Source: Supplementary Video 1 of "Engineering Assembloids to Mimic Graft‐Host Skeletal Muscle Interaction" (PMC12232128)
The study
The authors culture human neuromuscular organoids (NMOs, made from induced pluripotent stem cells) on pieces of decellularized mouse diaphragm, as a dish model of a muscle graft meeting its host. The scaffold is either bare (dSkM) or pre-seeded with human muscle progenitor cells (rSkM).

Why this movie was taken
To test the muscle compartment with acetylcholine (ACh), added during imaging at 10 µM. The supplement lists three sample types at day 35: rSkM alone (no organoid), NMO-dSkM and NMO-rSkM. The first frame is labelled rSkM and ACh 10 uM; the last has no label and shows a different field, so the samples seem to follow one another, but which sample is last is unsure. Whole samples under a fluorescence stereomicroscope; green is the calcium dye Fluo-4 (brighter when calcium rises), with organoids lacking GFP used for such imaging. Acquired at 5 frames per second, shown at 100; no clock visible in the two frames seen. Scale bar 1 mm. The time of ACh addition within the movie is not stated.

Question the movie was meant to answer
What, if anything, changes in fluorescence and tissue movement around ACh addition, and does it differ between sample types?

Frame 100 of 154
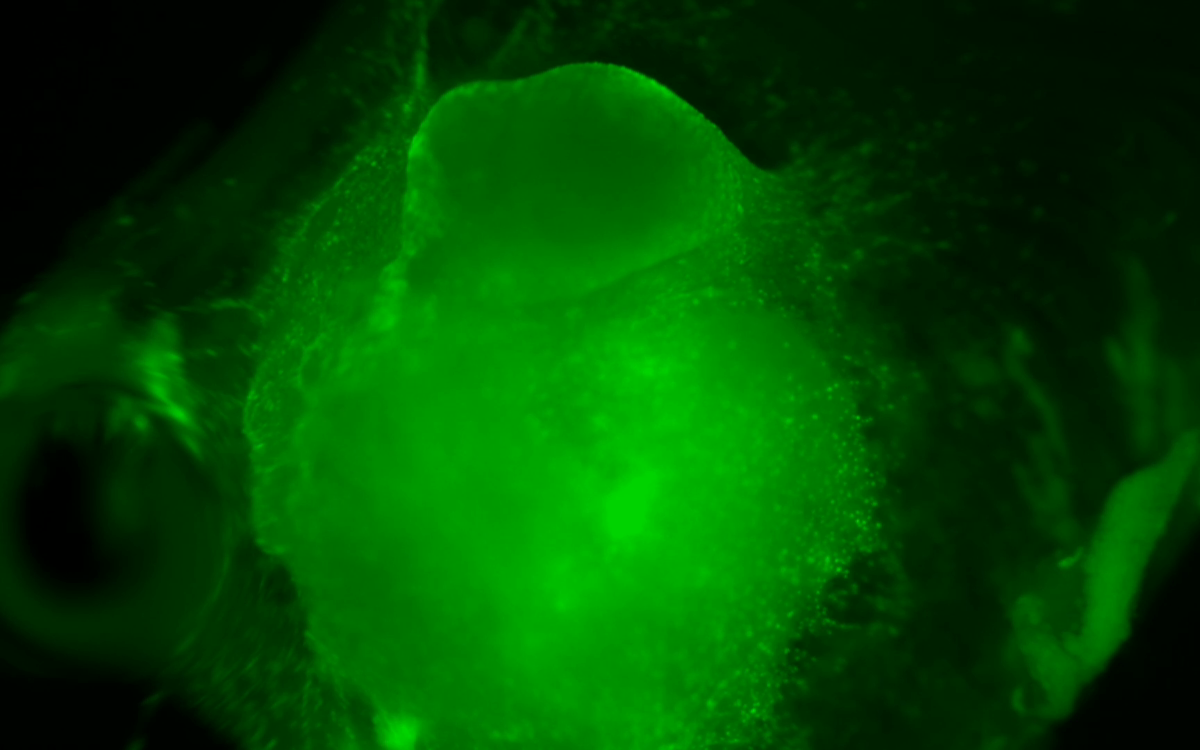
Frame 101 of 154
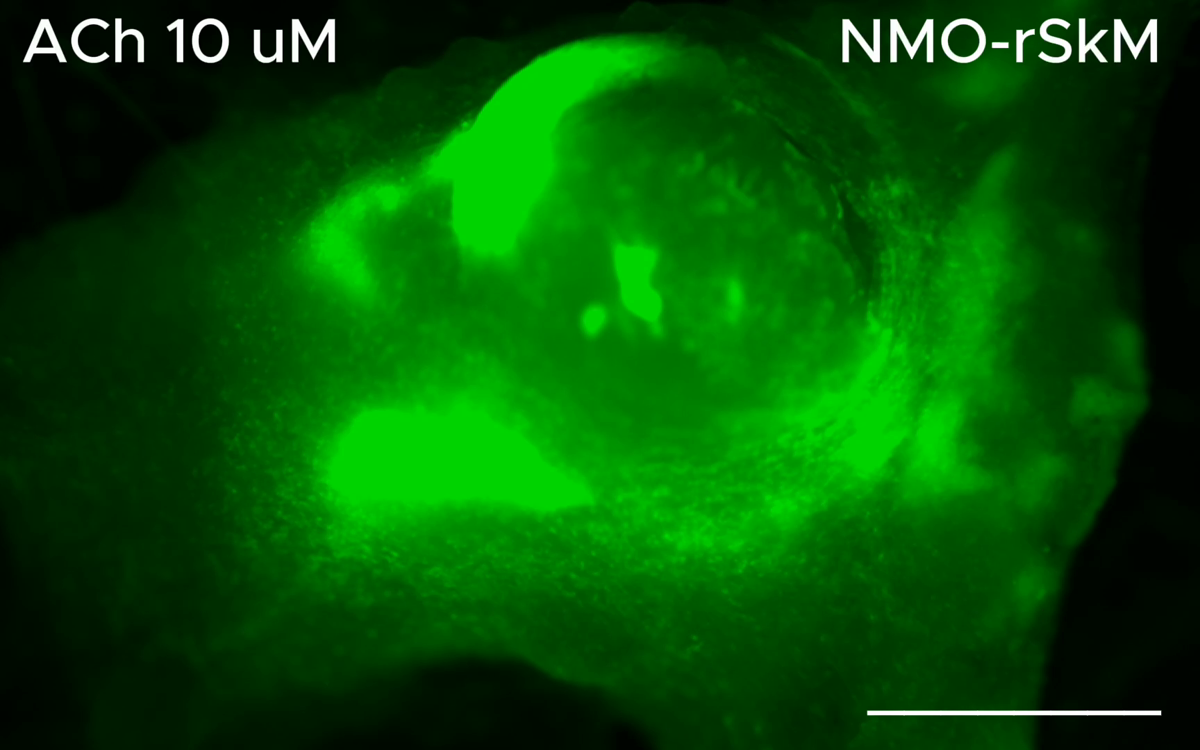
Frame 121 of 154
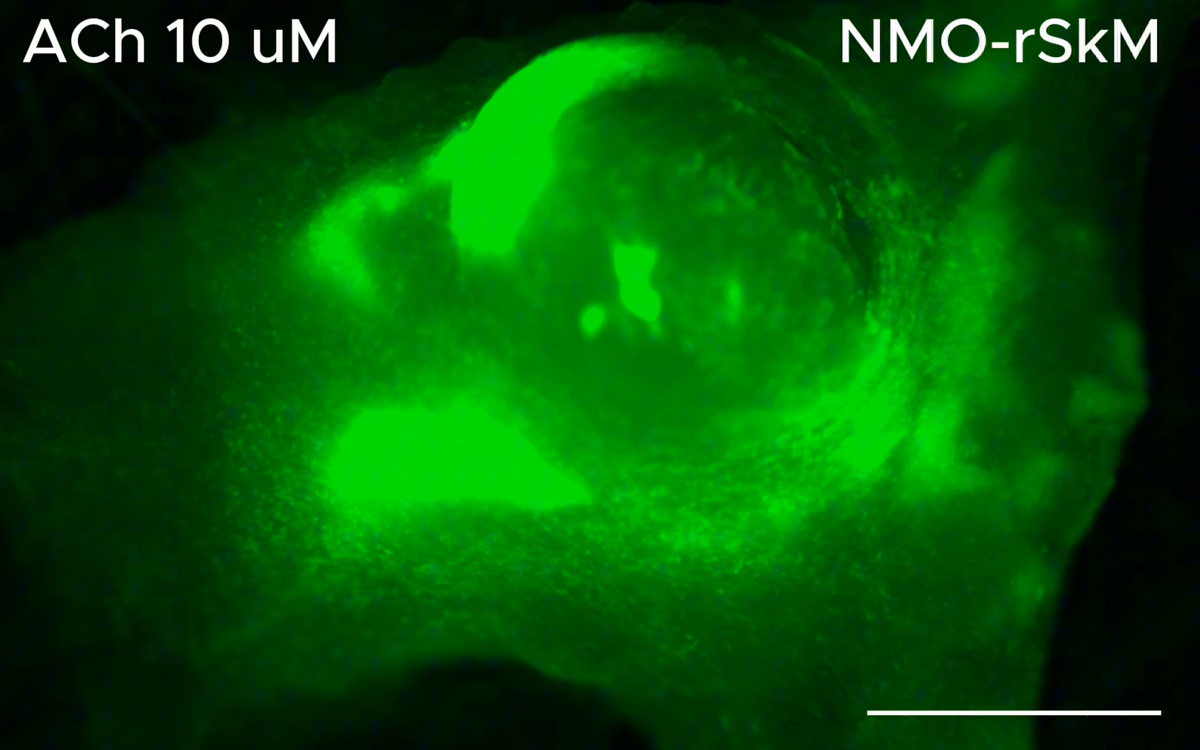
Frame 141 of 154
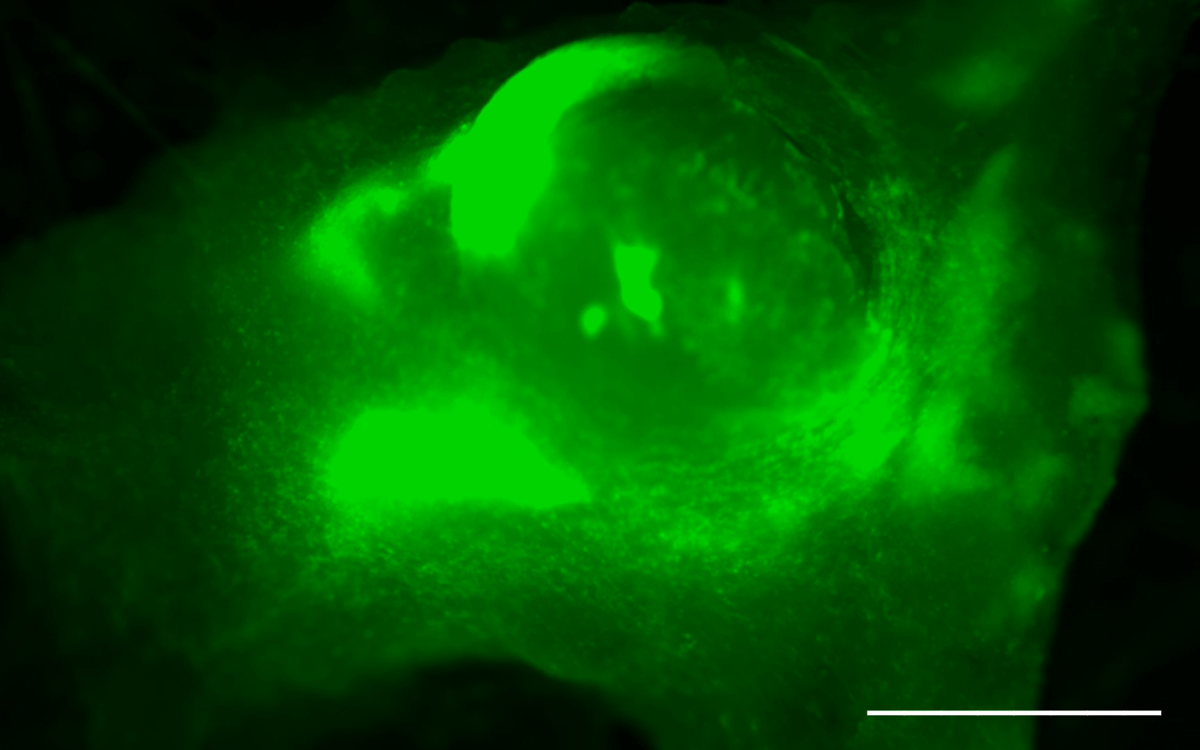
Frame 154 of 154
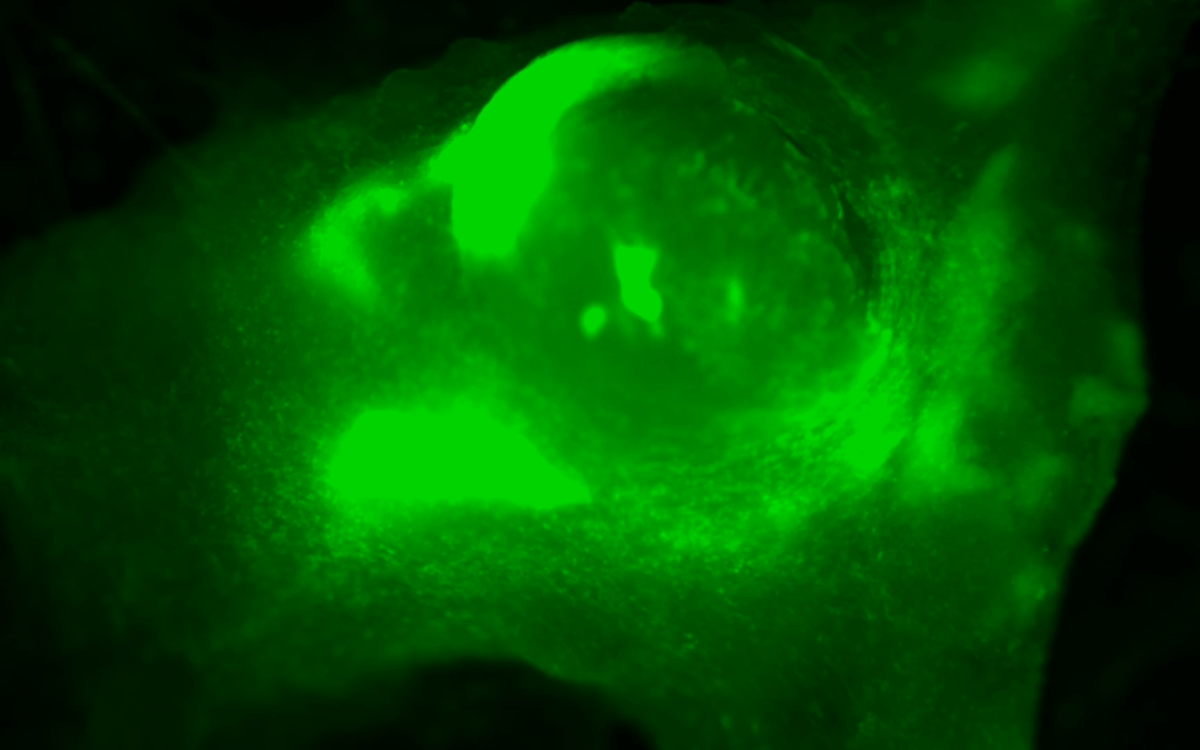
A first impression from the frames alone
The sample with the modest calcium rise contracts, while the sample with the strongest calcium flares barely moves. Seen: in NMO-rSkM, a broad Fluo-4 rise of about 10% goes with opposed movement toward the active scaffold (about 42 and 19 µm, roughly 5% shortening). In rSkM, single strands rise 30-40% but the sheet moves only a few micrometres. Established: force depends on sarcomere maturity, number of recruited cells, alignment and load, not on calcium alone. Inference: the organoid may mature or supplement the seeded muscle, or many weakly activated cells may sum their force. Different tethering, or dilution of the Fluo-4 change by out-of-focus tissue, could also explain it. One example per condition.

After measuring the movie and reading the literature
Organoid-muscle sheet contracts; muscle-only sheet glows, barely moves
In one movie, a muscle sheet carrying a neuromuscular organoid pulled together after acetylcholine although its readable calcium signal rose only modestly, while the single muscle-only sheet lit up brightly in a few strands but barely moved, most simply because few of its cells were working muscle fibres.

What limits this finding comes first: the muscle-only half rests on 1 rSkM sample, no other movie contains rSkM, force and myotube density in these fields were not measured, and no vehicle addition is shown.

Within the movie the contrast is real. After acetylcholine, NMO-rSkM tissue converges on a bright mass; the cell belt travels 42 um, the left scaffold about 19 um in opposition, and the two approach by 4%. Noise beforehand is below 1 um. In rSkM the median shift is 1.7 um and p99 4.4 um against noise of 0.7 and 2.5, though the tracker recovers an imposed 1% contraction. Local shifts of 7-10 um do occur beside its lit strands, so those strands probably pull, but the sheet does not follow.

The calcium half needs correcting. rSkM flares occupy 1% of the field and carry 15% of the extra light at onset, later 6%; the rest of the tissue also brightens slowly, by 6.5%, while empty background stays flat. In NMO-rSkM, windows following the tissue rise 7-9% in the left scaffold and only 3.6% in the belt, after most of its motion has begun; the belt is probably towed. The convergence point is clipped, so its calcium is unknown.

Untreated NMO-rSkM contracts to ACh in 3 of 3 segments (Videos 1, 3, 4), and bungarotoxin removes calcium and motion in 1 of 1. But modest calcium does not hold: Video 3 combines large motion with co-moving calcium of 10-11% median and up to 47%, the two positively correlated. Modest calcium is no general property of NMO-rSkM.

The simplest account, untested here, is muscle content. In other samples the paper shows sparse, thick myotubes in rSkM and a dense network in NMO-rSkM. Few fibres on a passive pinned matrix would shift it only locally. Different tethering remains a serious contributor; organoid-driven maturation is possible but unsupported. Organoid-free human muscle elsewhere contracts strongly to ACh, so the organoid is not required in principle.

The paper reports stronger NMO-rSkM contraction, measured as fluorescence variation. Its ROI data put rSkM at about 0.09 and NMO-rSkM at about 0.2 dF/F0, not significantly different, against this movie's ranking. Displacement maps appear only in the cardiotoxin experiments. Supplementary Fig S6 images were not available to me. What remains is a caution: in these constructs Fluo-4 change and shortening are different quantities, an expected point.

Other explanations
Not mutually exclusive.
1. Tethering or load contributes substantially: about 40%. For: pieces are held by four pins; rSkM looks taut with concave edges while the NMO-rSkM field shows free edges. Against, indirectly: CTX-damaged NMO-rSkM moves little (Video 4 p95 at most 9.5 um at 1D and 7.4 um at 5D, about 33 um at 20D), so muscle state matters in that format. These are different specimens, 1 per time point, and 20D was already moving at the first frame measured. Force was not measured.
2. Dilution or clipping lowers dF/F0 in NMO-rSkM: about 60% as a contributor. For: 5.8% clipped; Video 3, a dimmer sample of the same type, has co-moving dF/F0 median 0.10-0.11, maximum 0.47 with displacement median 12-17 um. Against: Video 4 no CTX, also clipped in places, has p99 0.30 (not motion-corrected).
3. Organoid factors mature the seeded cells: about 20% as a necessary part; no test. The paper suggests paracrine effects without testing this one; MYHC 2A was compared only with NMO-dSkM.
4. Addition artefact, focus change or stage drift makes the NMO-rSkM movement: below 5%. Against: opposed convergent vectors, 0.7 um prior noise, slow rise and relaxation, loss with BTX in another sample. A vehicle control is missing.
5. Bleaching: below 2%; does not explain reversible convergence.

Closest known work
NEAREST: PMC12232128 (opened). Same samples, same conclusion that NMO-rSkM contracts more; uses intensity as 'contraction' and, in what I read, does not compare rSkM displacement with calcium.

PMC4337710, human myobundles (opened, passages): organoid-free human muscle gives ACh calcium release and ACh force similar to tetanus; ACh calcium amplitude stays similar over 4 weeks while the abstract reports contractile strength and calcium handling improving. It also reports a POSITIVE force-calcium correlation, which is against a general split. No recellularized matrix.

PMC6516829, innervated 3D human muscle (opened, passages): 10 uM ACh gives immediate tetanus and collective calcium in muscle tissue before any neurons are added; co-culture contraction read as tissue movement, blocked by curare.

PMC10656354: title and opening only.

LEFT AS NEW: one side-by-side measurement (1 sample each) of displacement and Fluo-4 in rSkM and NMO-rSkM. No new principle.

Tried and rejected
- Tracker blindness in rSkM: rejected with imposed 1% and 2% contractions.
- Off-tissue light explaining the broad rSkM rise: rejected, flat background. Light scattered within the tissue from the strands is not excluded near them.
- Dark speck as clean marker of strand shortening: rejected, covered by the lit strand.
- Motion creating the scaffold calcium rise in NMO-rSkM: co-moving windows keep 7-9%.
- Minimum divergence as proof of contraction: rejected, NMO-dSkM gives the same by noise.
- General rule 'less calcium, more motion': rejected. In Video 3 co-moving calcium and displacement correlate positively (r 0.47, 0.40, 0.26 at frames 10, 15, 26).
- Checks failed and were repeated as 7 and 30; a check stopped after one segment. No calls remained for further tests at this revision.

